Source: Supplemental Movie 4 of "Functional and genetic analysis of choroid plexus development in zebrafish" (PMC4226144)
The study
The authors made a zebrafish enhancer trap line, Et(cp:EGFP)sj2, that expresses EGFP in the epithelial cells of the choroid plexus, and used it in an ENU mutagenesis screen for recessive mutations affecting this structure, which lies in the brain ventricles.

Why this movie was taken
It follows a living larva of one line from the screen, cp9.6, for comparison with a separate wild-type movie. Green is EGFP, which marks choroid plexus epithelium at two sites: diencephalic (third ventricle) and myelencephalic (fourth ventricle). Single panel, dorsal view of the head, 20× objective. Each frame is a confocal z-stack (4 µm steps) combined into one image. Imaging began at 54 hours post-fertilization, with a stack every 30 min for 48 h. No clock or scale bar is visible in the frames supplied.

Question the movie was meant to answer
How do the number, brightness, position and arrangement of GFP-positive cells change over time in this mutant larva?

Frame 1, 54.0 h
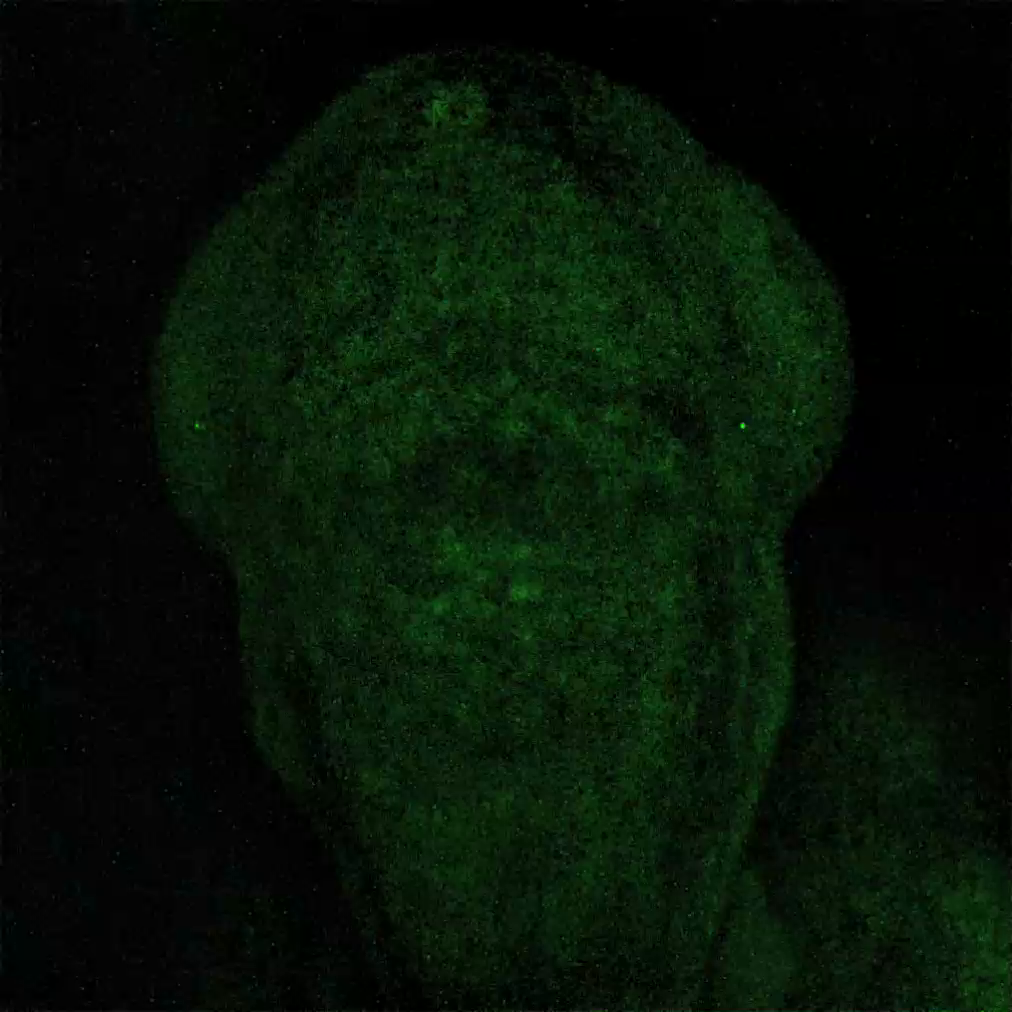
The choroid plexus is a sheet of specialised ventricular roof epithelium, joined by tight junctions and closely associated with blood vessels. It secretes cerebrospinal fluid and forms the blood-CSF barrier. Zebrafish have a diencephalic plexus over the third ventricle and a myelencephalic one over the fourth. In earlier work on another zebrafish reporter line, myelencephalic cells first appeared scattered across the hindbrain roof at about 2.5 days, moved toward the midline, and finished gathering by 4 days (PMC2528000). The enhancer trap reports this epithelial identity through EGFP, so following the labelled cells tests whether the cp9.6 larva specifies enough of them, keeps the reporter on, and gathers them normally.

At 54 h the larva has only just begun to show the reporter. Behind the midbrain, over the hindbrain, a handful of weakly EGFP-positive cells or small groups lie loosely scattered around the midline, barely above tissue background, with no single compact plexus yet. A small faint ring-shaped patch near the front of the head is more likely the pineal organ than the diencephalic plexus: in the study's early wild-type movie a ring of labelled cells is already there at about 30 h, and the diencephalic plexus later appears in front of it. The dim hindbrain signal could reflect recent promoter activation, since EGFP takes time to accumulate, or weak expression in this mutant; one frame cannot separate these.

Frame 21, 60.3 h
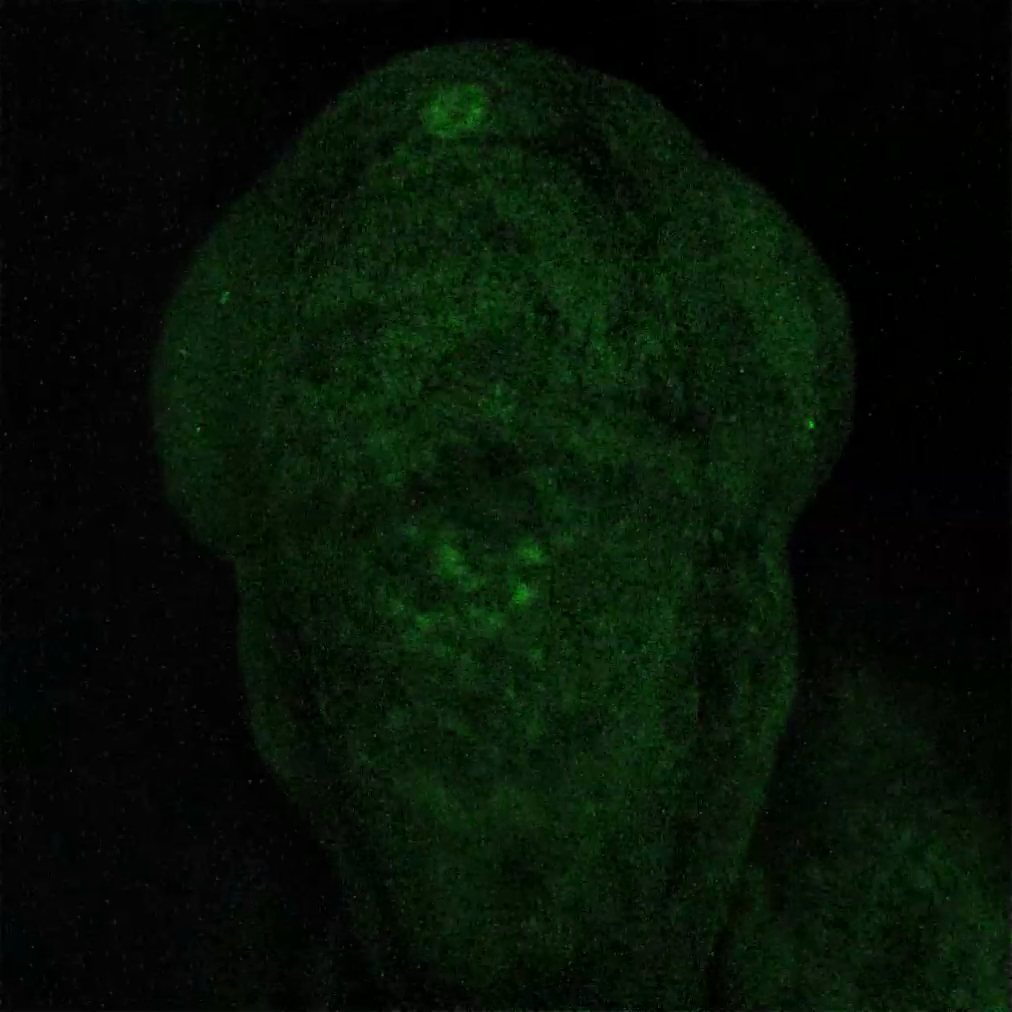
The choroid plexus epithelium is strengthening its reporter expression but not yet gathering. Over the hindbrain, the same few groups flanking the midline have brightened gradually into distinct spots, with fainter cells just behind them. This favours recent activation over a fixed low level at 54 h, with EGFP building up in cells that already occupy the roof. More labelled cells are discernible, though some may simply have crossed the detection threshold, so division or new recruitment cannot be claimed.

These groups have not converged: the gap across the midline remains, and the outer cells sit slightly farther apart. Growth or stretching of the thin roof could carry them outward, but a small change in head tilt could look the same. One larva's first hours cannot show a mutant delay.

At the front, the ring of cells, probably the pineal organ, persists without a real rise in expression. It brightens in a single step at about 57 h, together with the unlabelled skin in front of it, which points to a change in the depth imaged there; the hindbrain background does not step, so the gain in the hindbrain groups stands. No separate diencephalic plexus is visible yet.

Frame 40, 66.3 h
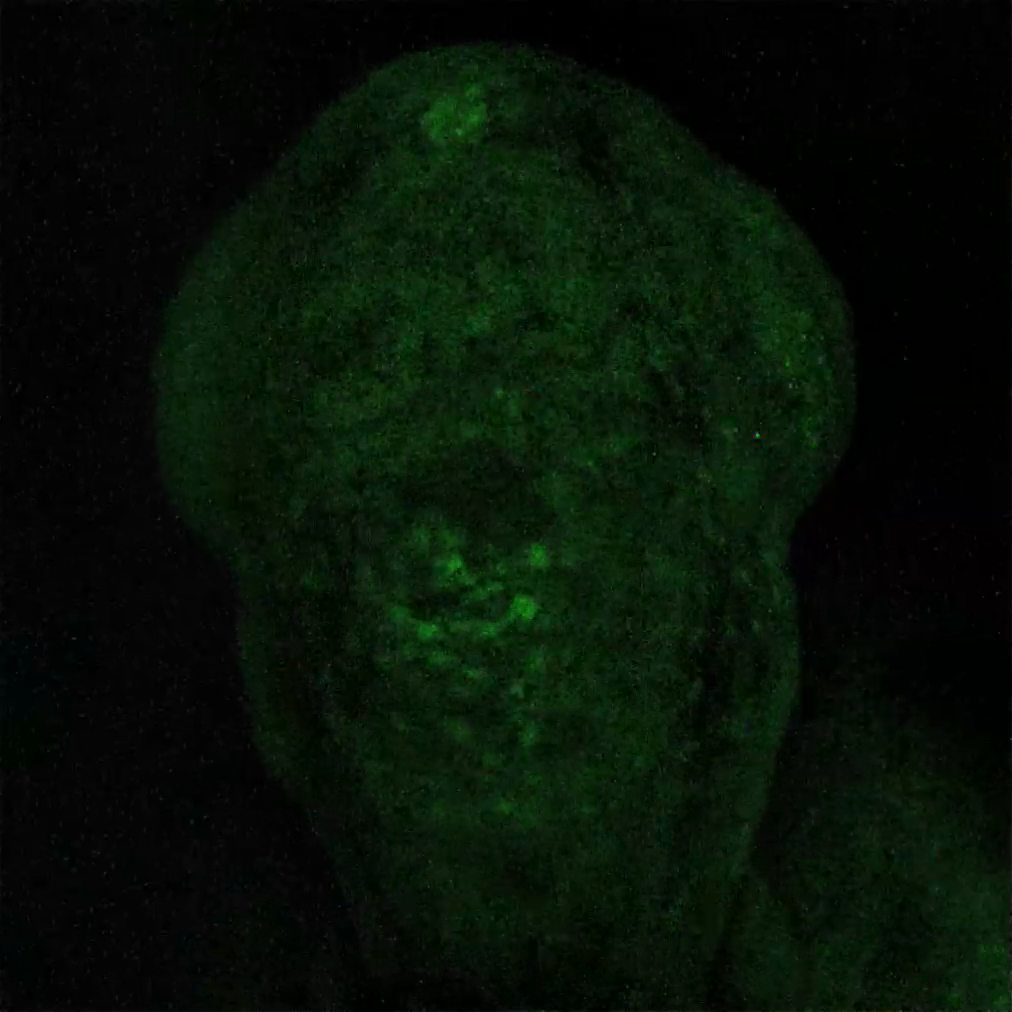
The hindbrain roof epithelium now forms a connected, open network rather than a compact plexus. The brightest groups keep their places and brighten modestly, while weaker cells between them become detectable. From about 62 to 64 h, EGFP-positive cells fill in a curved band across the midline at the rear of the main group, leaving an unlabelled space in front of it. The band probably consists of flattened or stretched roof cells whose reporter has built up, though thin cell extensions or the edge of a fold could look similar.

This bridging is not convergence: the brightest groups do not draw together, and the rear one shifts slightly tailward. Additional faint cells trail back along the hindbrain roof, so more of the epithelium is reporting, but new cells cannot be told from cells newly bright enough to see.

At the front, the ring has become a lumpy patch without clear brightening, perhaps through cell rearrangement or a slight change in tilt.

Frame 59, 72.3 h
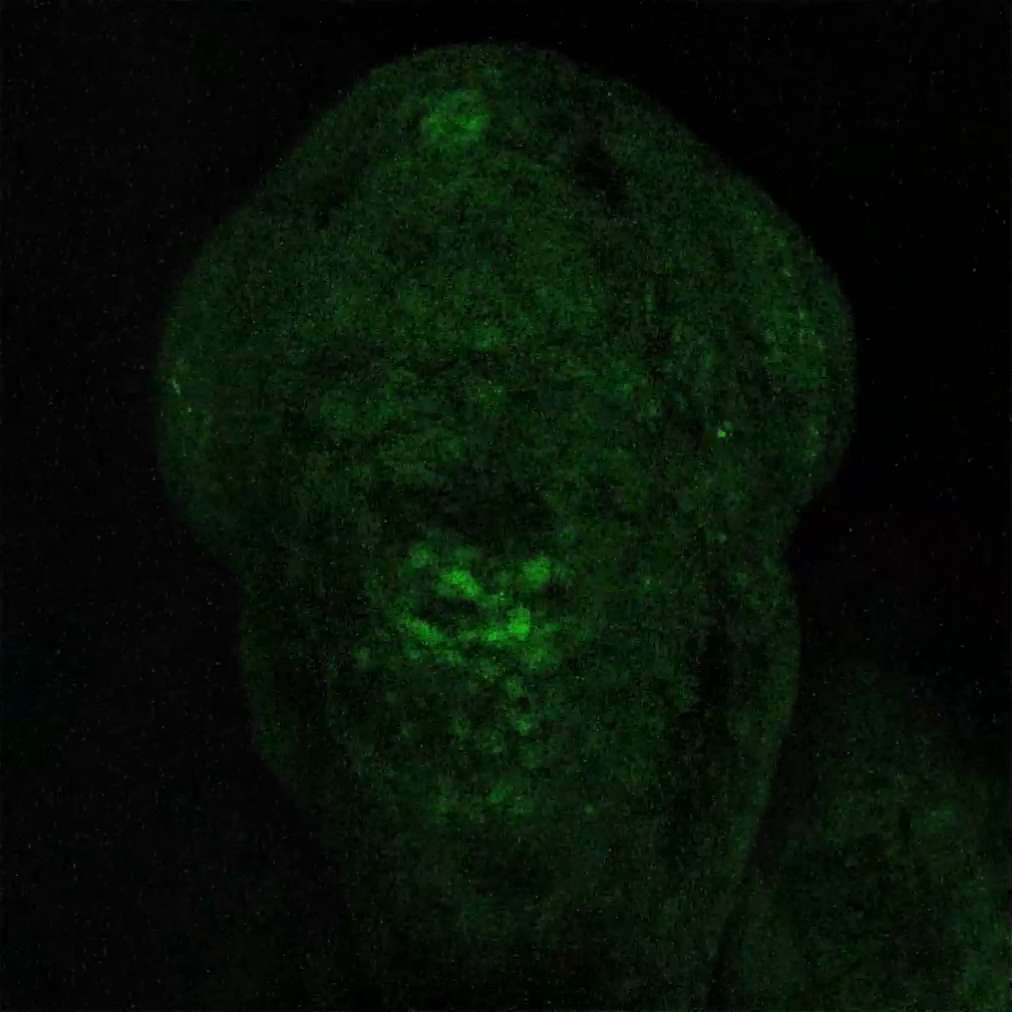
The myelencephalic epithelium keeps building up EGFP and becomes a thicker, more clearly cellular network, but still does not gather into a compact plexus. Its main groups broaden and brighten, most clearly from about 70 h. The front group on one side of the midline elongates obliquely toward the weaker bridging cells, so labelled epithelium now almost encircles the unlabelled space. Continued reporter accumulation in cells already present probably explains most of this, though cell spreading or added neighbours could contribute.

Several groups shift slightly tailward, but the paired groups come no closer across the midline, so roof growth or a small tilt fits better than convergence. The trailing cells also become more distinct far back along the roof. At 72 h the front of the labelled field still spans about a fifth of the head's width, whereas the study's wild-type larva has drawn its plexus into about a seventh. That suggests slow gathering here, although with one larva of each kind and different mounting it is not proof, and in earlier work cells were still gathering at 3 days (PMC2528000).

The front patch looks ring-like again, as expected if it is the pineal organ, making its earlier lumpiness weak evidence for rearrangement.

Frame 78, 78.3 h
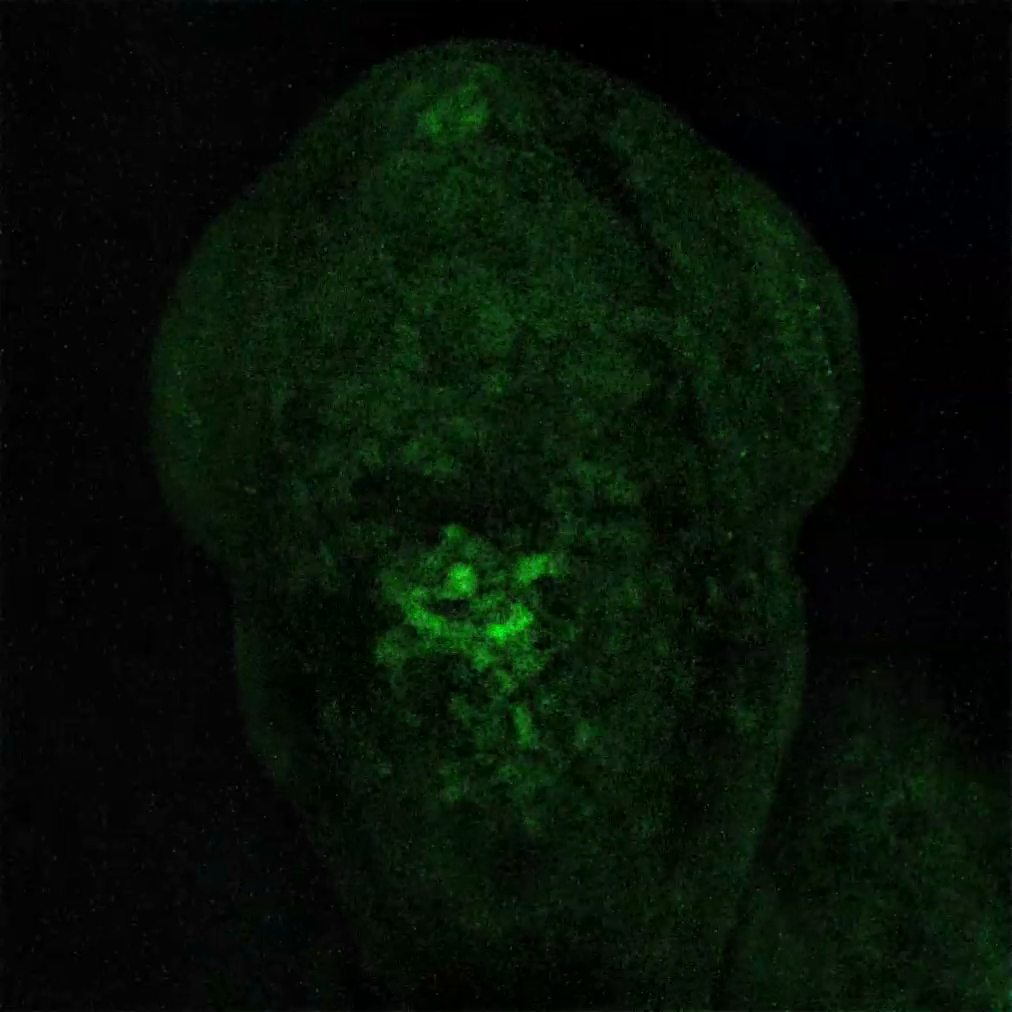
The hindbrain roof epithelium is knitting into a more continuous sheet, with local tightening but still no gathering into a single plexus. The front group beside the midline changes from an oblique streak to a compact, rounded cluster. The cells bordering the unlabelled space brighten and crowd its edges, so the space shrinks to roughly half its area. The rear group's brightest part now lies nearer the midline. These changes build gradually, and cell shortening, rearrangement or folding of the roof could explain them, as could spreading or rising EGFP in weakly labelled border cells.

The labelled field as a whole does not contract. Faint cells at one outer edge become clearer, the front pair remains separate, and trailing cells near the midline become brighter and more elongated. EGFP therefore keeps accumulating, which argues against a general failure to maintain the reporter; assembly is the more likely problem, since the study's wild-type plexus is already narrower. The earlier tailward shift does not continue, weakening the case for sustained roof growth.

At the front, a new faint labelled strip appears from about 75-76 h just ahead of the ring. In the wild-type larva the diencephalic plexus arises in this position, so this is probably its first visible sign here. The ring behind it, probably the pineal organ, stays unchanged.

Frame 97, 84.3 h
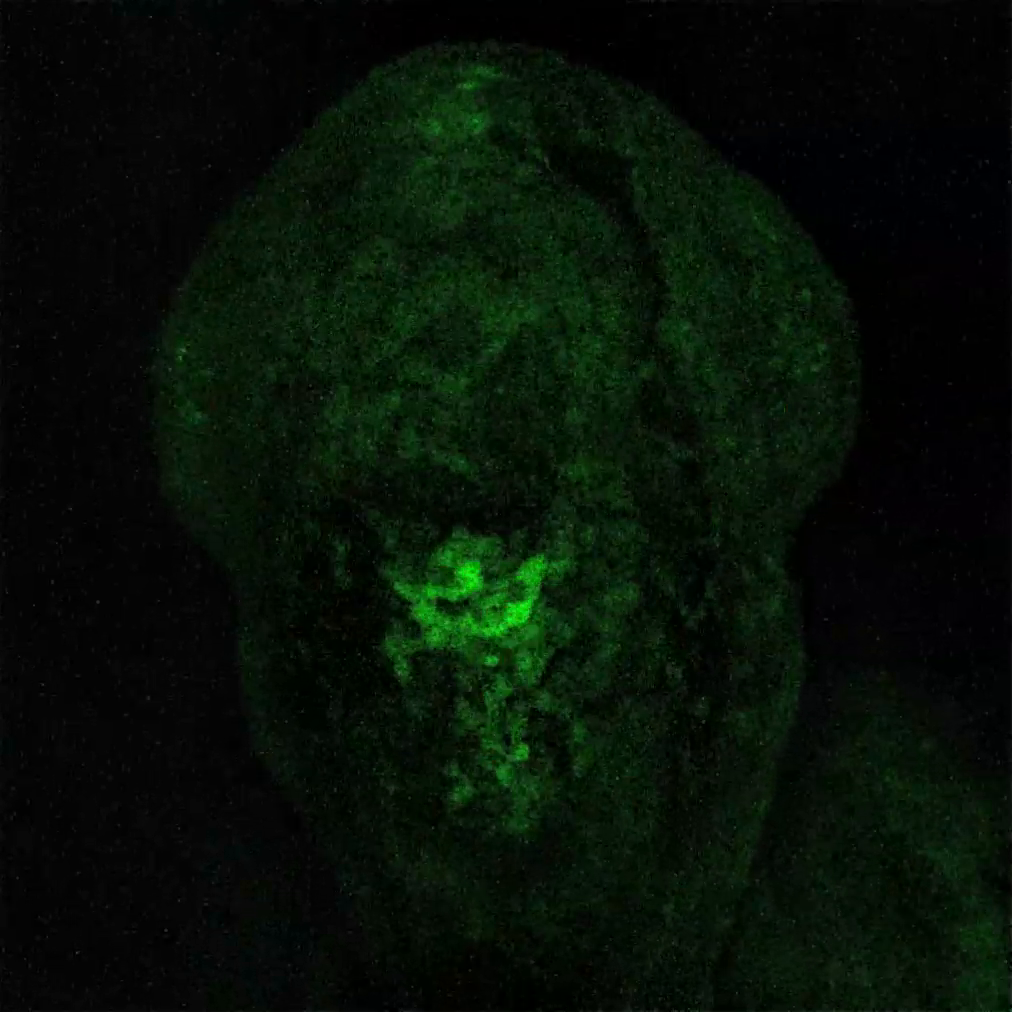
The myelencephalic epithelium is joining its separate groups into a continuous meshwork, still without collapsing into one compact plexus. From about 79 to 80 h, the rounded front cluster connects through a labelled ledge to the outer cells on its side, narrowing the unlabelled space to a slit. On the opposite side, front and rear groups brighten and link into a continuous arc by 84 h. Cell spreading or rearrangement probably contributes, but rising EGFP in cells already bridging these groups could give the same result.

The rear group's brightest part now lies farther from the midline again, so its earlier inward shift was not sustained convergence. The front pair comes about a tenth closer but remains apart, and the main field narrows only slightly. Behind it, trailing cells brighten into a narrower, chain-like column, and some lie slightly farther tailward; local midline alignment is possible, though tilt is not excluded. Reporter maintenance thus looks intact, while incomplete compaction persists.

At the front, the new labelling ahead of the ring resolves into two short transverse bands that slowly brighten, probably the early diencephalic plexus. The ring behind it loses its outline, leaving two faint spots at its sides.

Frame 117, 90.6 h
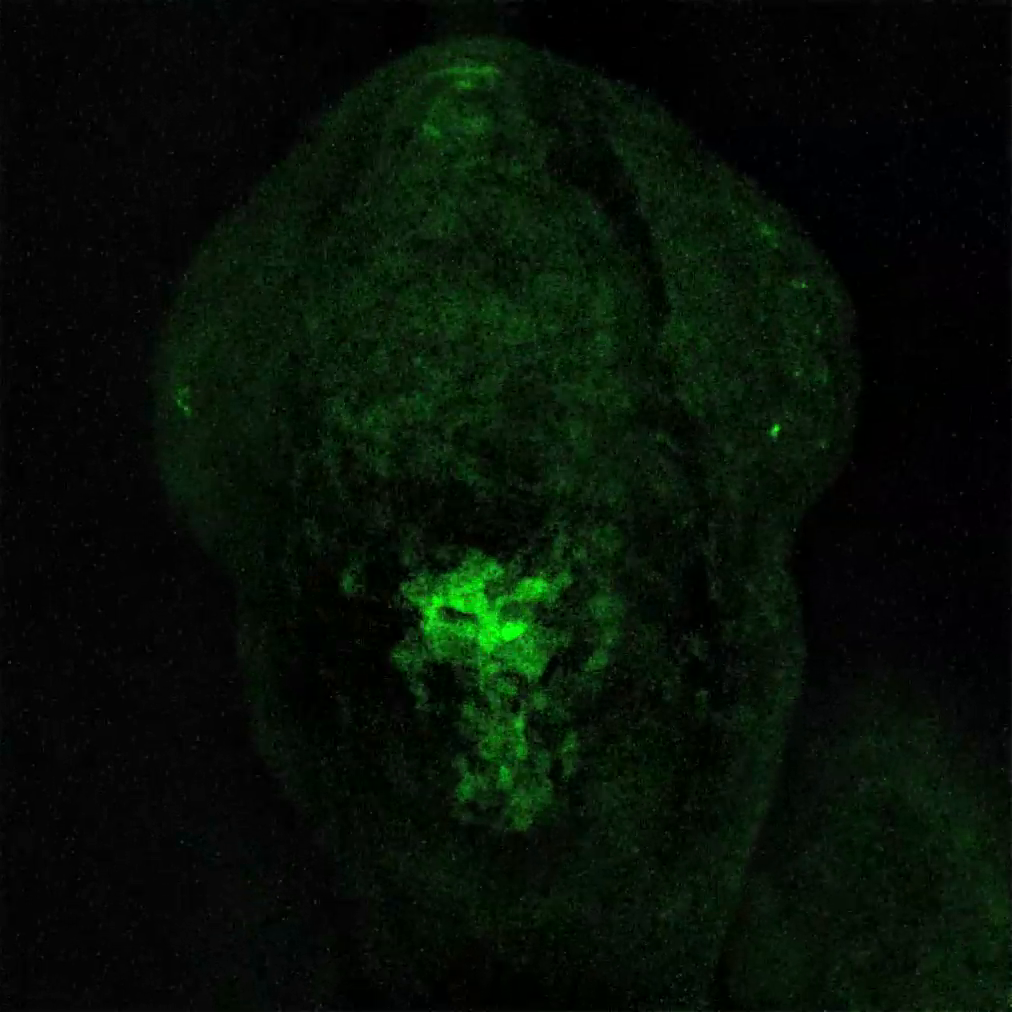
The myelencephalic epithelium is now consolidating locally, the clearest tightening so far, though it is still not one compact plexus. The rounded front cluster broadens and merges with the outer cells on its side. A brightly labelled bridge then joins it to the rear group near the midline, strongest after about 89 h, closing the slit into a small enclosed gap. Rising EGFP in the bridging cells could contribute, but the outer cells on this side also move inward and the front of the field narrows by about 15%, favouring some real rearrangement or folding of the roof.

On the opposite side, the continuous arc seen at 84 h did not last: by about 86 h its front and rear groups separate into compact clumps, perhaps as cells shorten or exchange neighbours. The main field shifts slightly tailward while the end of the trailing column stays put, so the labelled territory shortens modestly; head growth or tilt could contribute. The column remains dispersed but becomes fuller and brighter. Assembly therefore looks slow and incomplete rather than absent.

The probable diencephalic plexus is also advancing: the two bands ahead of the old ring brighten, most clearly after about 88 h, and the front one becomes a thin transverse strip. It is still far smaller and dimmer than the solid cluster in the study's wild-type larva at this age.

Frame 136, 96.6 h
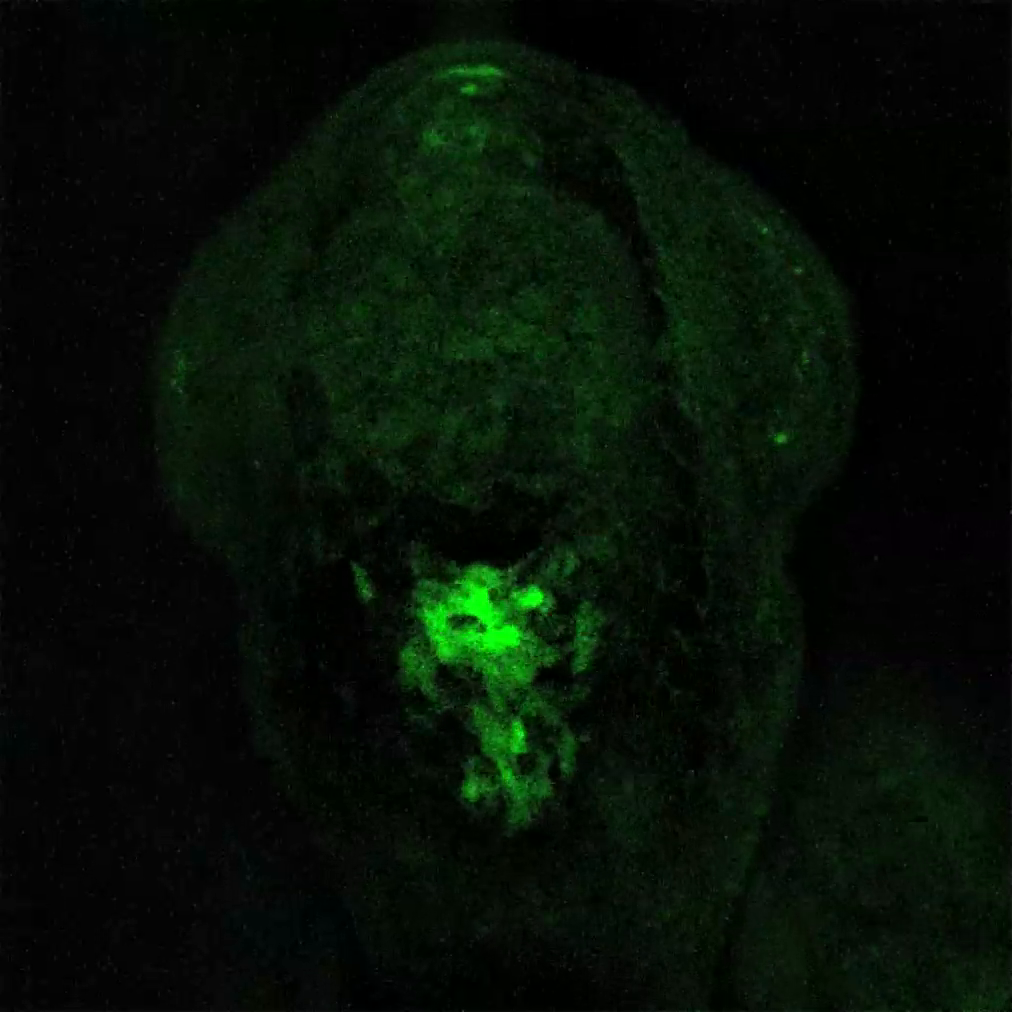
The myelencephalic epithelium is condensing into a compact core at the front of its field, while the rest remains dispersed. The front cluster and rear group brighten along their shared bridge until they form one nearly continuous mass. Across the midline, the front group shortens from an oblique streak into a rounded knot by about 94 h and comes slightly closer to the core without fully merging. Its outline contracts as its signal intensifies, so cells are probably shortening or packing together, perhaps with some folding, and not only accumulating EGFP.

The enclosed gap persists and becomes rounder instead of closing, so the tightening is incomplete. Flanking cells stay outside the core, some now distinct and elongated, and the trailing column breaks into brighter strands and clumps, with its end barely moving. These cells maintain the reporter but have not joined the core, supporting slow, uneven assembly over loss of epithelial identity.

The probable diencephalic plexus keeps brightening as a thin transverse strip with a small clump behind it, so its cells are still accumulating EGFP, though it does not thicken into a cluster. The two faint spots behind it, left from the probable pineal ring, do not change.

